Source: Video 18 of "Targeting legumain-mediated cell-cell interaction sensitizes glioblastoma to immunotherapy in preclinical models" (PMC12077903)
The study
The authors study LGMN made by tumour-associated macrophages, using single-cell RNA data, cultured macrophages and glioblastoma cells, and mouse tumours. One part tests whether GSK3β and STAT3 signalling have a role in how LGMN affects macrophage movement.

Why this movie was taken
It is one of four (Videos 16-19) of mouse Raw264.7 macrophages in 96-well plates, with LGMN recombinant protein in the presence or absence of the STAT3 inhibitor WP1066 or the GSK3β inhibitor AR-A014418. The file has no condition label; by order it is probably LGMN plus WP1066, but this is not certain. Single panel: grey Incucyte live images with coloured cell outlines and track lines overlaid from TrackMate, software that links cells between frames. The paper does not explain the colours; they are not described as a fluorescent marker. Methods: one image every 15 min, 24 h culture; no clock or scale bar visible in the two frames seen.

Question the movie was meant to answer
How do the macrophages move under this treatment, and how fast, compared with the other conditions?

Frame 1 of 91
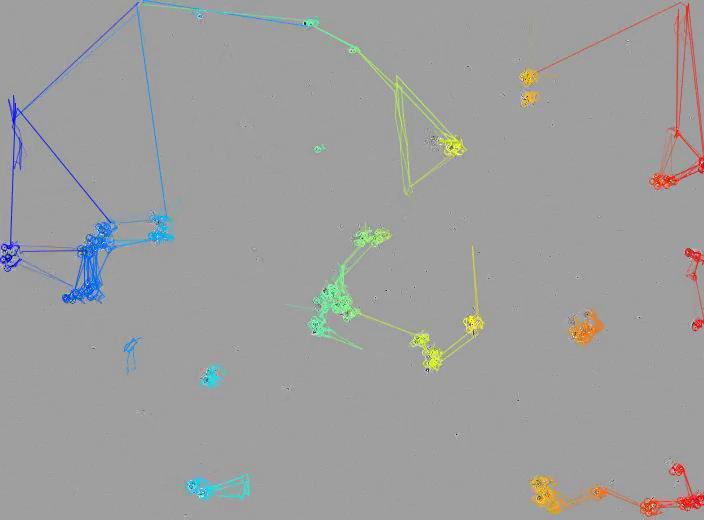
These are Raw264.7 cells, a mouse macrophage line, sparsely seeded on the floor of a plastic well. In general, macrophages crawl by pushing out the front with polymerising actin, gripping through integrins and pulling up the rear with myosin. Legumain (LGMN) is a protease best known from lysosomes, but it can also be secreted; here the recombinant protein is probably in the medium, where it could act on the cell surface. The experiment asks whether its effect on movement needs signalling through GSK3β or STAT3. If this is the WP1066 well, STAT3 is being inhibited. STAT3 acts largely through transcription, so an effect on motility could build over hours, though faster non-transcriptional effects, or toxicity, are also possible.

At the start, the macrophages sit as small rounded cells, singly or in loose clusters, with wide bare substrate between them. No cell shows a clear long protrusion or a front and rear at this resolution, so none can be called polarised. The tracks are already drawn, so they probably include later positions and say little about movement yet. Dense tangles around clusters would fit local wandering; the long straight links joining separate clusters more likely reflect the software switching between cells than real migration.

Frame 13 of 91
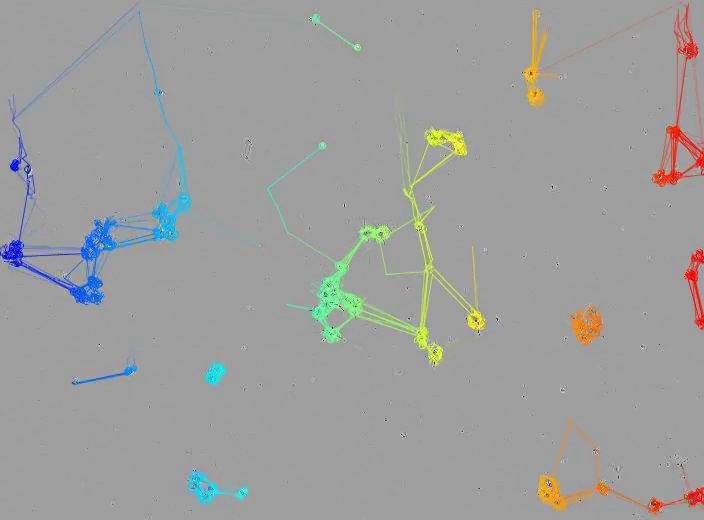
Over these roughly 3 hours (assuming 15 min per frame), most macrophages stay with their clusters while a few loose cells are still arriving on the plastic. Cells appear on bare substrate at lower left within 15 min and beside an upper left cluster by 45 min, without crossing from the field edge, so they probably settled from suspension. The large clusters hold their places, their cells probably held by adhesion to neighbours and substrate.

One lone cell or pair in the centre runs down past the upper clusters at roughly three to four cell widths per 15 min, pauses for about 45 min, then runs on toward the gap below. A pair near the upper left edge and a small clump entering at the upper right edge advance the same way and stop. At least some long links therefore follow moving objects and are not software switching.

Intermittent actin-driven crawling would fit the uneven pace. Yet the shared direction and the fresh arrivals favour passive sliding of weakly attached cells, while the still clusters rule out simple stage drift. No leading edge settles it, and no treatment effect can be judged without the other conditions.

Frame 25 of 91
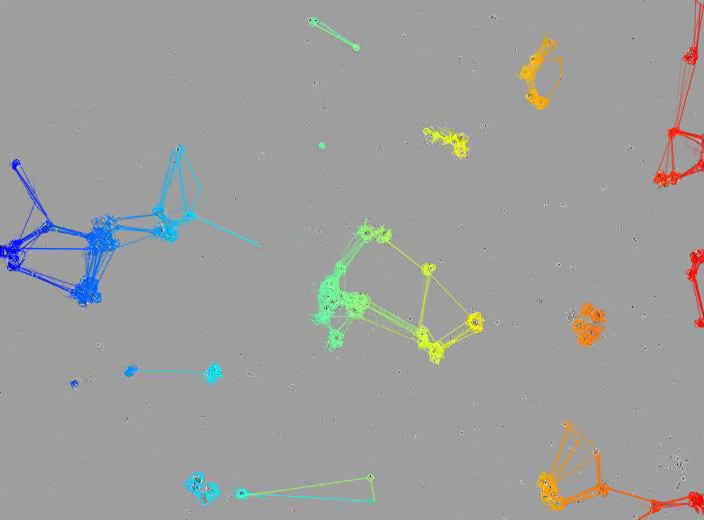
Over these roughly 3 hours most macrophages stay anchored in their clusters, while the last loose cells arrive and halt. The central traveller settles in the gap between clusters within the first 15 min and stays. Farther left, one cell drops quickly beside its cluster and then stays put for about 2.5 hours, while a neighbour nearer the left edge advances more slowly and halts only at the end. A small clump coming from above joins the upper-right group, which lengthens into a curve.

These travellers again share a direction. A long thin filament, more than twice a cell's width and probably debris, drifts the same way at about two and a half cell widths per 15 min until it reaches the large central cluster. It cannot crawl, so medium was probably flowing over the cells here, and passive sliding that ends once integrins grip becomes the better explanation. Intermittent crawling remains possible for the slow mover, but no leading edge is visible.

The earlier long tracks fade because the overlay shows a limited time window, so their loss does not mean that movement is slowing. The software outlined the drifting filament and linked it to a stationary cell, so some links are not migration paths.

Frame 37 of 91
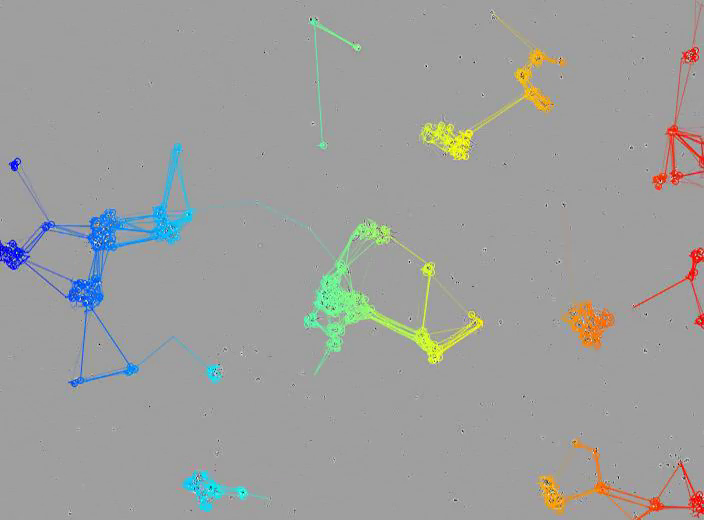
Almost all the macrophages are now anchored, and the free travelling seen earlier has nearly stopped. Over these 3 hours or so the clusters hold their places, and the central traveller stays where it settled in the gap. Two late arrivals remain. A lone cell above the lower-right cluster steps a short way in the earlier travellers' direction during the first hour, then halts. A small clump reaches the outer tip of the upper-right group by about 7 hours and stops, completing an open arc around bare substrate. Such move-then-stop patterns fit weakly attached cells being caught as integrins grip, though a pause in crawling could look the same.

Within clusters, local shuffling probably continues: a few cells at the central cluster's left margin become separately outlined. The right-hand cluster covers about a quarter more area, counting cells without outlines too, so it is probably spreading or gaining cells, though no division is shown.

Several new long links join cells that never moved, and others run through tiny specks that are probably debris. Speeds taken from these tracks would overstate migration. The quiet period could reflect firm adhesion or inhibited signalling; this well alone cannot separate them.

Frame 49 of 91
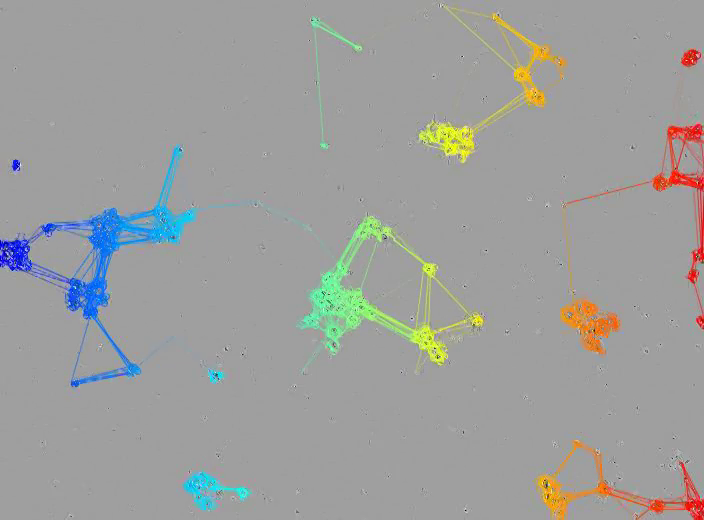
The macrophages are still anchored, and any movement is now local, at the cluster edges. Over these 3 hours or so, solitary cells such as those at the upper centre stay put, and no new traveller crosses the open substrate. With no lone cells left sliding or crawling, the earlier travel looks like an early phase, probably ended by integrin attachment.

Clusters now differ in fate. The large central cluster broadens by about a tenth, while the right-hand cluster gains little area but becomes more lobed, as cells flatten and push outward or rearrange; growth or division could also contribute, though no division can be identified. In contrast, the small isolated cluster at lower left, between the left and central groups, loses more than a third of its outlined area and looks ragged, with specks collecting close by. Its cells may be compacting, leaving or dying, but nothing here reports death.

At roughly 12 hours most clusters persist without mass detachment, which argues against severe general toxicity but not local death or milder inhibition. The long link above the right-hand cluster passes through a stationary speck, so it records no migration.

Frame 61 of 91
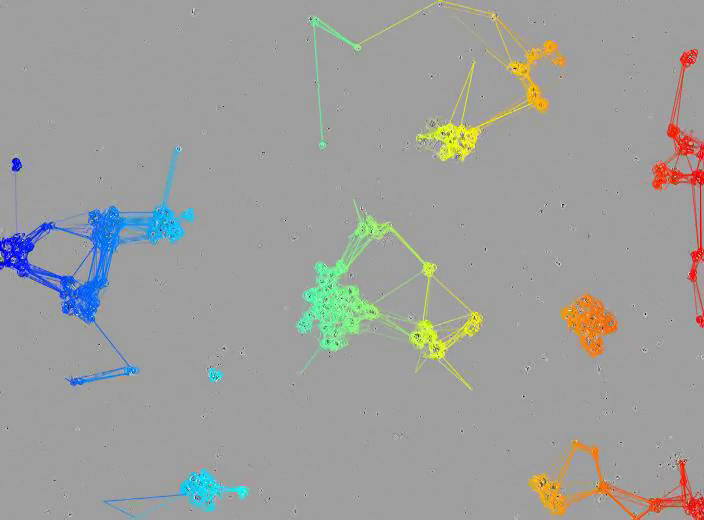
The macrophages remain anchored, and their activity is now mostly rearrangement within clusters. Over these 3 hours or so, the right-hand cluster fills the notches between its lobes without shifting as a whole, covering about a quarter more area. The large central cluster also becomes a fuller sheet of separately outlined cells. Flattening and repacking against neighbours would do this, as would growth and division: RAW264.7 cells commonly double in less than a day, and about 15 hours have passed. I cannot identify a division, and changing outline detection may add to the apparent filling. The small isolated cluster at lower left does not share this growth and stays shrunken.

Small groups are more mobile. Near the upper right edge, cells shift from a level row to a slanted one midway through the interval, while the upper-right group keeps its open arc and reshapes its upper limb. These short moves lack the shared direction of the early travellers, so they fit active local crawling better than sliding.

Solitary cells at the upper centre stay put. New links reaching bare substrate or specks show no cell travelling along them, so they still inflate apparent speed.

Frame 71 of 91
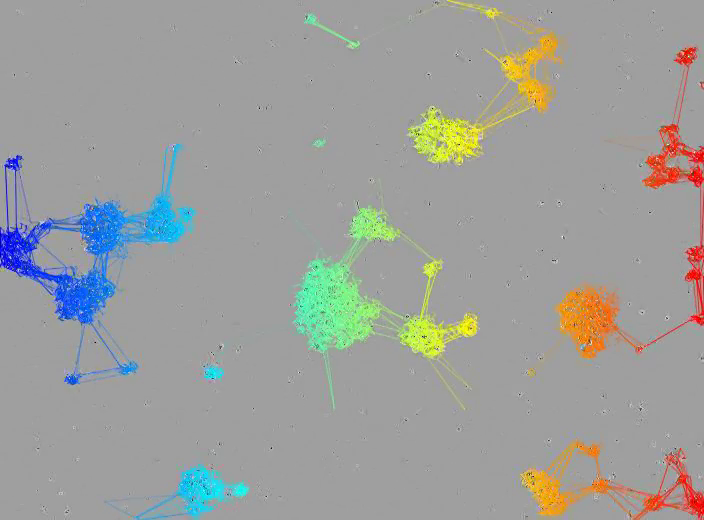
The macrophages remain anchored about 17.5 hours in, and their clusters widen in place rather than migrating. Over these 2.5 hours or so, the large central cluster becomes a denser, rounder patch covering roughly a third more area, and the right-hand cluster and the one at upper right of centre enlarge by half or more. RAW264.7 cells would not normally multiply that fast, so flattening and outward repacking of compact clusters are more likely, with some proliferation. Crowded outlines and tracks exaggerate the gain, and I cannot follow any cell through division.

From about midway, nearly every cell gains short, jagged track segments, even the lone cells at the upper centre, which otherwise stay put. Immobile specks begin to step with the cells from about 16.75 hours, and the companion wells step alike at the end, so the stage or image alignment is shifting; the overlay draws those steps slightly ahead of time. Dense tangles are therefore weaker evidence of local wandering than my first note suggested.

The lower-right part of the central group fills the gap to the pair beside it, while the pair itself hardly moves. Continued attachment argues against severe general toxicity, but cannot identify an LGMN or inhibitor effect.

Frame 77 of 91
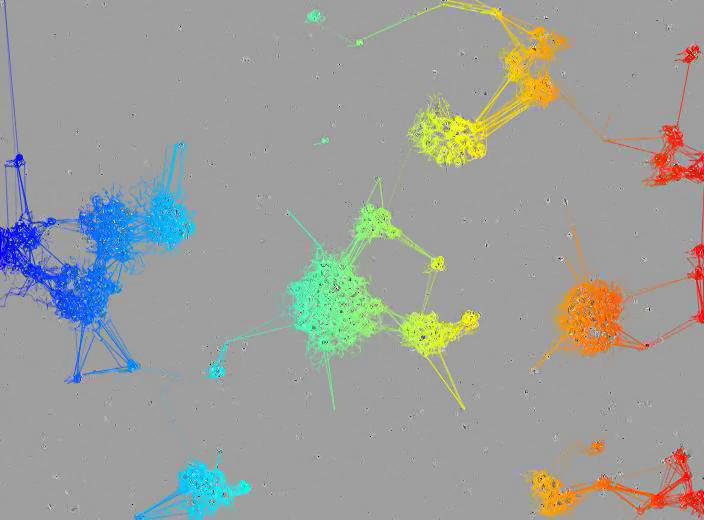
The macrophages remain attached at about 19 hours, and their clusters keep widening in place while no cell visibly migrates across the open substrate during these 90 minutes. The right-hand cluster gains about two fifths in apparent area and the central one about a sixth. Such a gain in 90 minutes is too fast for division, so cell flattening at the margins, inflated by crowded tracks and outlines, is more likely. Solitary cells, clusters and immobile specks jump together near the start, and companion wells jump at the same frame. A stage or alignment shift therefore explains much of the bristling tracks around the left and central clusters, which are weak evidence of increased crawling.

The cluster at upper right of centre gains a loose fringe of outlines and tracks along its upper left margin. Its cells may be rearranging or spreading there, but I cannot follow one outward, and changing detection could produce the same fringe. Above the right-hand cluster, a speck is briefly outlined and long links join specks to the cluster, although no macrophage makes that journey.

Persistent attachment fits viable, mostly non-migratory cells, but says nothing specific about LGMN, STAT3 or GSK3β.

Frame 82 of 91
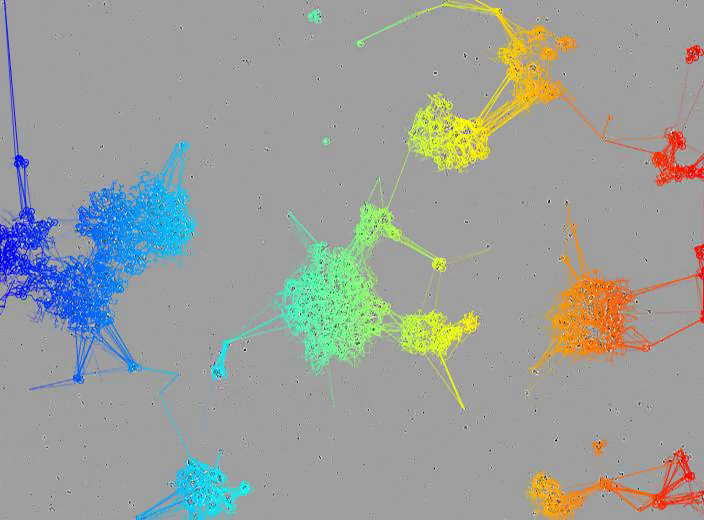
The macrophages stay attached at about 20 hours, and over these 75 minutes their clusters widen markedly in place. The large central cluster and the right-hand cluster each gain about a third in apparent area, and outlines fill much of the space between the two upper clusters on the left. Daughter cells could not supply that so quickly, so flattening and short-range crawling at the margins are more likely, exaggerated by crowded tracks and false detections. I see no identifiable division.

In the upper-right group, cells at the outer edge become separately outlined, so contacts there may be loosening. The fringe on the cluster at upper right of centre persists and fills with outlines, making real occupation by cells more likely than I suggested before.

Lone upper-centre cells lose their short tails while staying put, supporting the earlier stage-shift reading. New long links still show no travelling cell, and no inhibitor effect can be inferred.

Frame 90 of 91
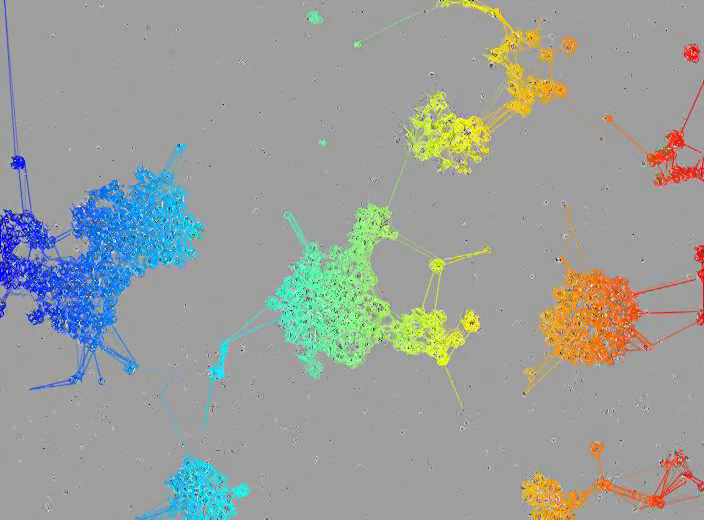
The macrophages finish the recording, at about 22 hours, still attached, with their rapid widening slowing down. Over these 2 hours the two upper left clusters become almost one continuous sheet, the right-hand cluster gains nearly a fifth on both sides, and the large central cluster bulges at its left and lower left margins. The total area covered by cells barely changes after the first hour. Spreading, short crawling and probably some proliferation could together push these edges outward, but I see no identifiable division.

The upper-right group keeps an open ring around bare substrate, which stands out as its tangled tracks thin, with one small clump at its outer edge standing apart. Slow local rearrangement and loosened contacts could maintain this gap, but some of the apparent opening is only the overlay clearing.

Elsewhere too the bristling tracks shorten as older segments drop out, while the clusters stay where they were and remain wide. This supports the stage-shift explanation and suggests small net movement within clusters. Lone cells at upper centre also barely move.

Persistent attachment and expansion fit mostly viable cells with little net migration. Whether LGMN or an inhibitor caused that requires comparison with the other wells.

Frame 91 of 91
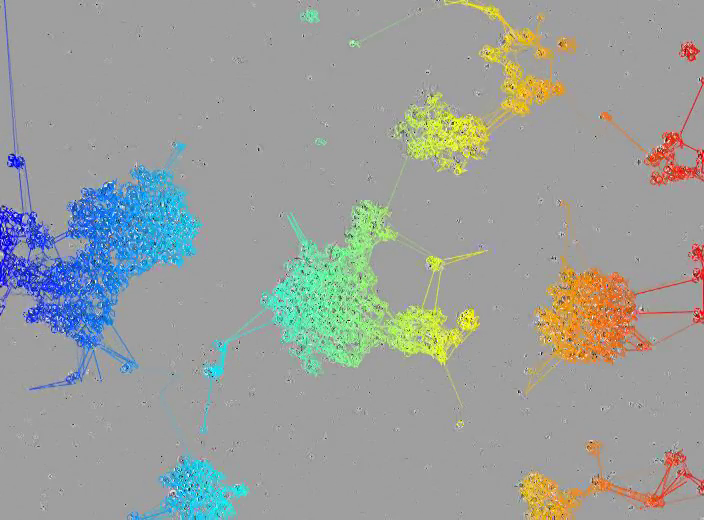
The macrophages stay attached in the same clusters, and none visibly crawls or detaches in this last 15 minutes. Lone cells, whole clusters and even loose debris all step slightly the same way, while the older track lines stay where they were drawn. Macrophage motility cannot move debris in unison, so this is the clearest evidence yet for a stage or alignment shift, and a speed calculated from this step would be false. Below the central group, a speck that was already present gains an outline, so no cell has arrived there.

Over about 22 hours, a brief early phase of lone-cell travel gave way to lasting adhesion and slow cluster expansion, probably through spreading and proliferation. Whether LGMN, STAT3 or GSK3β shaped that behaviour needs the companion wells, with shared shifts and false links removed before comparing speeds.

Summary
RAW264.7 macrophages attach to plastic through integrins and, in general, crawl by actin-driven protrusion and myosin-driven retraction. Here they began as lone cells and loose clusters with wide bare substrate between them. During roughly the first 7 hours (15 min per frame), a few cells appeared on bare substrate or travelled in a shared direction, then halted. A debris filament drifted the same way, so medium flow carrying weakly attached cells until they gripped is the better explanation, though some crawling remains possible. By about 9 hours almost every cell was anchored.

Afterwards the macrophages reorganised mainly in place. Clusters filled their notches slowly to about 15 hours, then cell-covered area roughly doubled by about 20 hours and levelled off; the upper left clusters almost merged. That is probably too fast for division alone, so flattening and repacking probably contributed, with some inflation from crowded tracks. I could not identify a division. One small isolated cluster at lower left instead lost more than half its area by 15 hours. Lasting attachment argues against severe general toxicity, but does not show how LGMN, STAT3 or GSK3β acted.

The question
This movie answers it only partly. After early travel (frames 2-28), the macrophages show little net migration; later movement is mostly cluster expansion and local rearrangement (frames 37-90). The movie gives no reliable speed: I saw no scale bar, links join different cells or pass through debris, and outlines crowd together. Cells and immobile specks step together from about frame 68 to 91, most clearly at frames 72 and 91, and Videos 16, 17 and 19 make similar steps at those frames, so the shift is instrumental. Covered area also grows two- to four-fold in all four wells, but starting densities differ and no file has a condition label. The low motility cannot be assigned to STAT3 inhibition without identified wells, replicates and drift-corrected tracks.

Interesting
1. Early travellers share a direction with a drifting debris filament, then stop (frames 3-28; filament, frames 13-19). Passive settling before firm adhesion would contaminate motility averages. Confidence: moderate to high for passive drift of at least some objects, lower for each cell. Test by rotating the plate, using passive beads, letting cells attach longer before imaging, and blocking actin or integrins.

2. Large clusters expand strongly while the solitary upper-centre cells remain single or nearly so and one small cluster shrinks among specks (frames 10, 49, 61, 91). Neighbours may promote survival or division, or isolated cells may be unhealthy. Confidence: moderate for the difference, low for the cause. Test with nuclear labelling, EdU and a death dye across seeding densities, plus conditioned medium.

3. Clusters widen fastest between frames 61 and 82, and coverage rises over the same period in the companion wells, as the stage shift develops. Cells may flatten together after about 15 hours, or a shared imaging change may alter detection. Confidence: moderate for the expansion, low for the cause. Test with membrane and nuclear reporters, fixed focus, and outlines measured without tracks on raw images.

